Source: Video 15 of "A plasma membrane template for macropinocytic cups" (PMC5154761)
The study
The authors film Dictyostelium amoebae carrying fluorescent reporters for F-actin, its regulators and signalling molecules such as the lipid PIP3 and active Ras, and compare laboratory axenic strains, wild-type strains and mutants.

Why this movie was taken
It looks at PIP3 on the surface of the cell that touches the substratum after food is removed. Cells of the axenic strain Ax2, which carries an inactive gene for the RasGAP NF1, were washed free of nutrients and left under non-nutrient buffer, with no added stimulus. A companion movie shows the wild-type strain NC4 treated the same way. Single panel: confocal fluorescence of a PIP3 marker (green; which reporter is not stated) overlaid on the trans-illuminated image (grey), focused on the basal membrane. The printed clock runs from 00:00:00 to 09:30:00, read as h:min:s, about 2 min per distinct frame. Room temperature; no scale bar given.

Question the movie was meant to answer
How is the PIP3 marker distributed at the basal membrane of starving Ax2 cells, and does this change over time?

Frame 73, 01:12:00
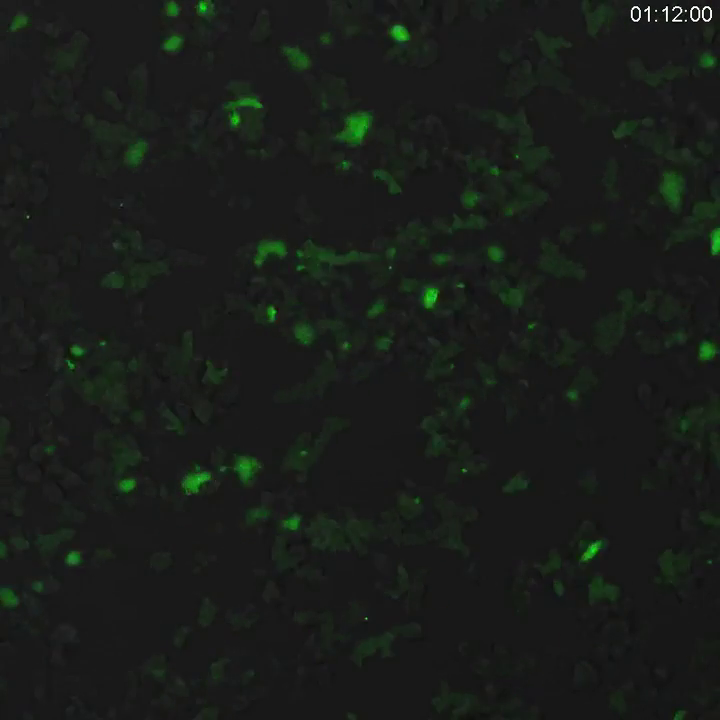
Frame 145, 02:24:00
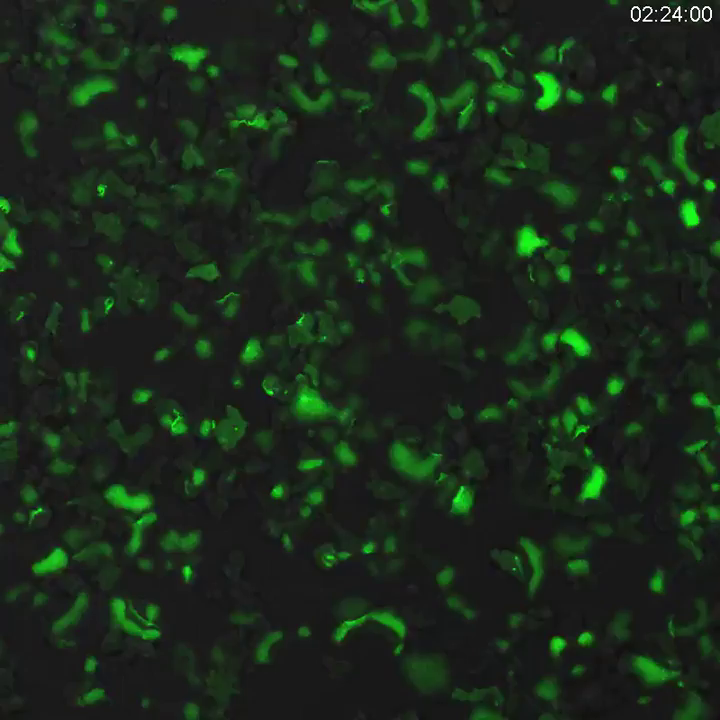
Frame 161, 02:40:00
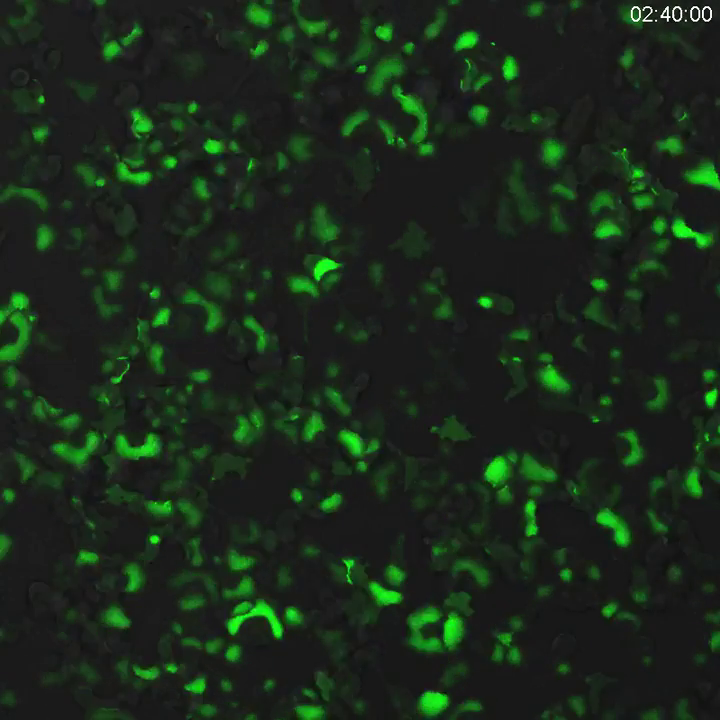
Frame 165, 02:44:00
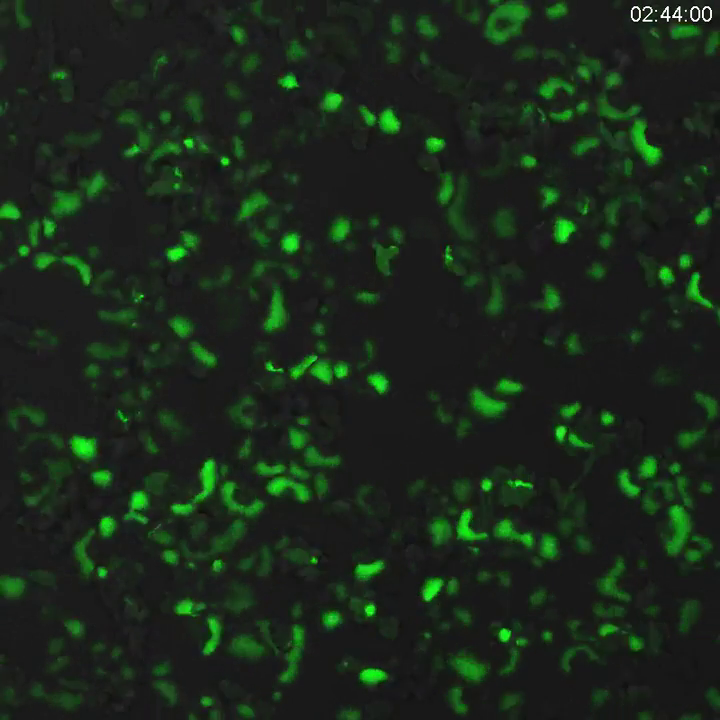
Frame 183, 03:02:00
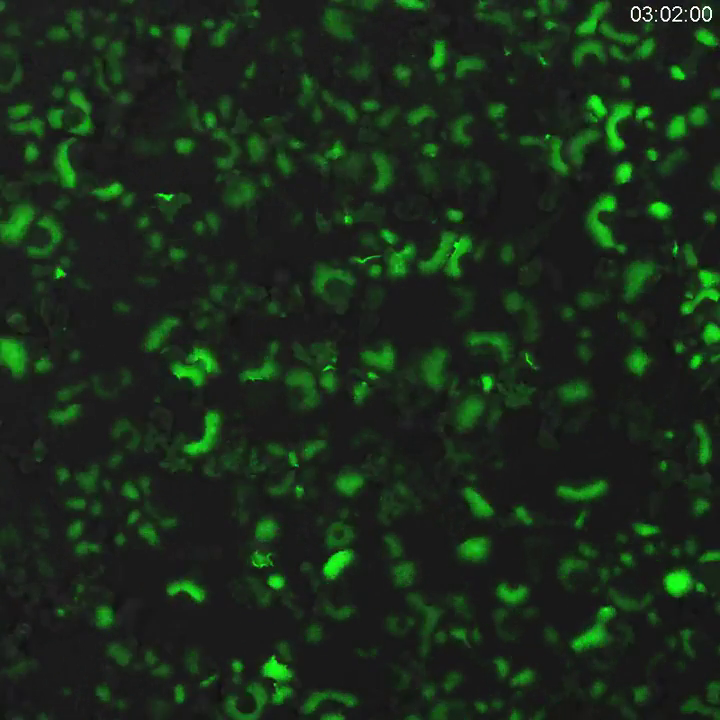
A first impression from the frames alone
Two PIP3 fronts at opposite ends of one stretched strand: candidate wave-driven fission or tug-of-war. Seen: in each of these two frames, two compact domains of similar brightness lie at the ends of a narrow strand of faint marker, like a dumbbell. The notes mention a domain pinched at its waist but not these linked pairs. Known: multinucleate axenic cells can divide by traction without mitosis, and other Dictyostelium work describes cortical waves driving fission when a wave reaches the cell edge and carries off part of the cell. Inference: one cell may carry two competing PIP3 fronts that pull its body into a thread. If they part, strong Ras signalling without NF1 could reshape cell size as well as feeding. Alternatives are two neighbours, one of them trailing a retraction fibre, or a cell ending a mitotic division.

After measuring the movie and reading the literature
Signal fronts split and stretch starving amoebae
In starving lab-strain amoebae, a bright patch of the signalling lipid PIP3 sometimes breaks into two halves that move apart within a minute or two and draw the cell into a dumbbell, but whether the cell then divides or snaps back could not be determined.

Three tests this idea needs are missing or unfavourable. The movie has no nuclear or membrane label, so mitosis and continuity of the strand cannot be tested. NF1 dependence is untested, because the NC4 movie has too few bright patches. Lasting separation was tested and not supported: signal lay beyond both ends one minute later in 55 of 76 events (72%), and in 69% of control pairs.

What is seen? Starving Ax2 amoebae cover their undersides with moving PIP3 patches, the basal actin waves. Both reported dumbbells are real (2 of 2), and a third lies beside the second. Before each named dumbbell the midpoint held a single domain: a blob at 113, two arcs at 114, the dumbbell at 115; a blob at 145, a C-shaped arc at 146, the dumbbell at 147.

Frames are one minute apart and cells can be followed for only one or two, so I asked whether the order holds across the population. A strict thin-strand test finds 2.2 times more linked pairs than a rotated null, and 3.7 times more in held-out frames; many single hits are still chance. Among 76 hits, a bright domain filled the midpoint in the two minutes before in 59 and in the two minutes after in 28 (before only 39, after only 8; p=0.008, and 0.0001 in held-out frames). In 303 control pairs the figures were 38% and 41%. About 30 events therefore exceed chance; 17 had no central domain before. Two cells approaching each other would give the opposite order.

I infer that one wave breaks and its halves pull the cell out between them, at about 70% for the named pairs. Mitosis stands at about 20%: waves are reported to stop in mitosis, yet a bright domain is usually present just before, but without nuclei this is not decisive. Outcomes differ by eye: ends apart at 304-306, one end fading with a tail at 148 and 426. No fission rate can be given.

The source passages and figures I opened report patch frequency and strain dependence, not this sequence. The nearest paper opened, PMC9563996, describes wave-driven cytofission in oversized cells, citing Flemming et al. 2020, which I could not open. What is left as new is the splitting and stretching in an ordinary starving Ax2 population, in one movie. Nuclear and membrane labels at 5-10 s intervals would decide the outcome.

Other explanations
1) End of an ordinary mitotic division (about 20%). For: starving cells may still finish mitoses; daughters crawl apart on a thin bridge; in the averages no domain stands out at the midpoint 3-4 min before, though tracking is lost by then. Against: a bright basal domain is present 1-2 min before in 59 of 76 hits, whereas waves are reported to cease during mitosis (PMC11099102, a check, in a septase-null multinucleate mutant). No nuclear label.
2) Two neighbours, one trailing a retraction fibre, or two cells approaching (about 7% for the named pairs; a large share, perhaps a third or more, of census hits). For: rotated-partner nulls pass the strand test often; 17 of 76 hits lack a central domain before. Against: the ends come from a shared midpoint; the order in time is the opposite of approach (39 before only, 8 after only).
3) A third cell pushing through the strand (midwifing), under 2%: none seen in the gap.
4) Imaging or codec artefact (about 1%): frames distinct, almost no saturated pixels.

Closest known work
Nearest opened: PMC9563996 (relevant passages). It says wave-driven cytofission was confirmed in oversized D. discoideum cells (citing Flemming et al. 2020), with the wave segment covering the base of the emerging daughter, and ties waves and fan-shaped movement to NF1 loss. Same: a PIP3/actin wave carrying off part of an NF1-deficient cell. Left as new: the break of one PIP3 domain into two opposed halves with dumbbells in an ordinary starving Ax2 population not reported as enlarged; fission itself is not shown here. 
Flemming et al. 2020, PNAS (PMC7104017): attempted, not in the open collection; likely the closest work, and it may already contain this. 
PMC2645504 (passages): model of cytofission; cites multiple leading edges tearing cells apart independently of the cell cycle. Differs: model and mutants, not PIP3 waves. 
PMC11099102 (passages): waves cease in mitosis. 
PMC6799977 (passages): waves and migration modes; no fission match. PMC7616836 (passages): NF1 and PIP3 domains in macropinocytosis. PMC7349700: no match for wave. 
PMC8942472, PMC8666840: search results only, not opened.

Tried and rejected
Fission from fate: rejected. An earlier comparison of on-axis with off-axis signal at +1 min (70-75% against 34-45%) looked favourable but was biased, because flanks were selected dark; against dark-flanked control pairs the difference vanishes (72% against 69%). These controls have somewhat darker flanks than the hits (6.5 against 9.3-9.6).
A loose strand test was mostly chance (about 1% of pairs, null 0.7-0.9%). A first census script gave no output. NC4 as negative control: uninformative. Red channel too compressed to trace outlines. Hits per frame follow patch abundance, but the detector needs bright patches, so this was not used against mitosis.
Against the reading in a check: 17 of 76 hits had no central domain before, 28 of 76 had one after, 8 only after.

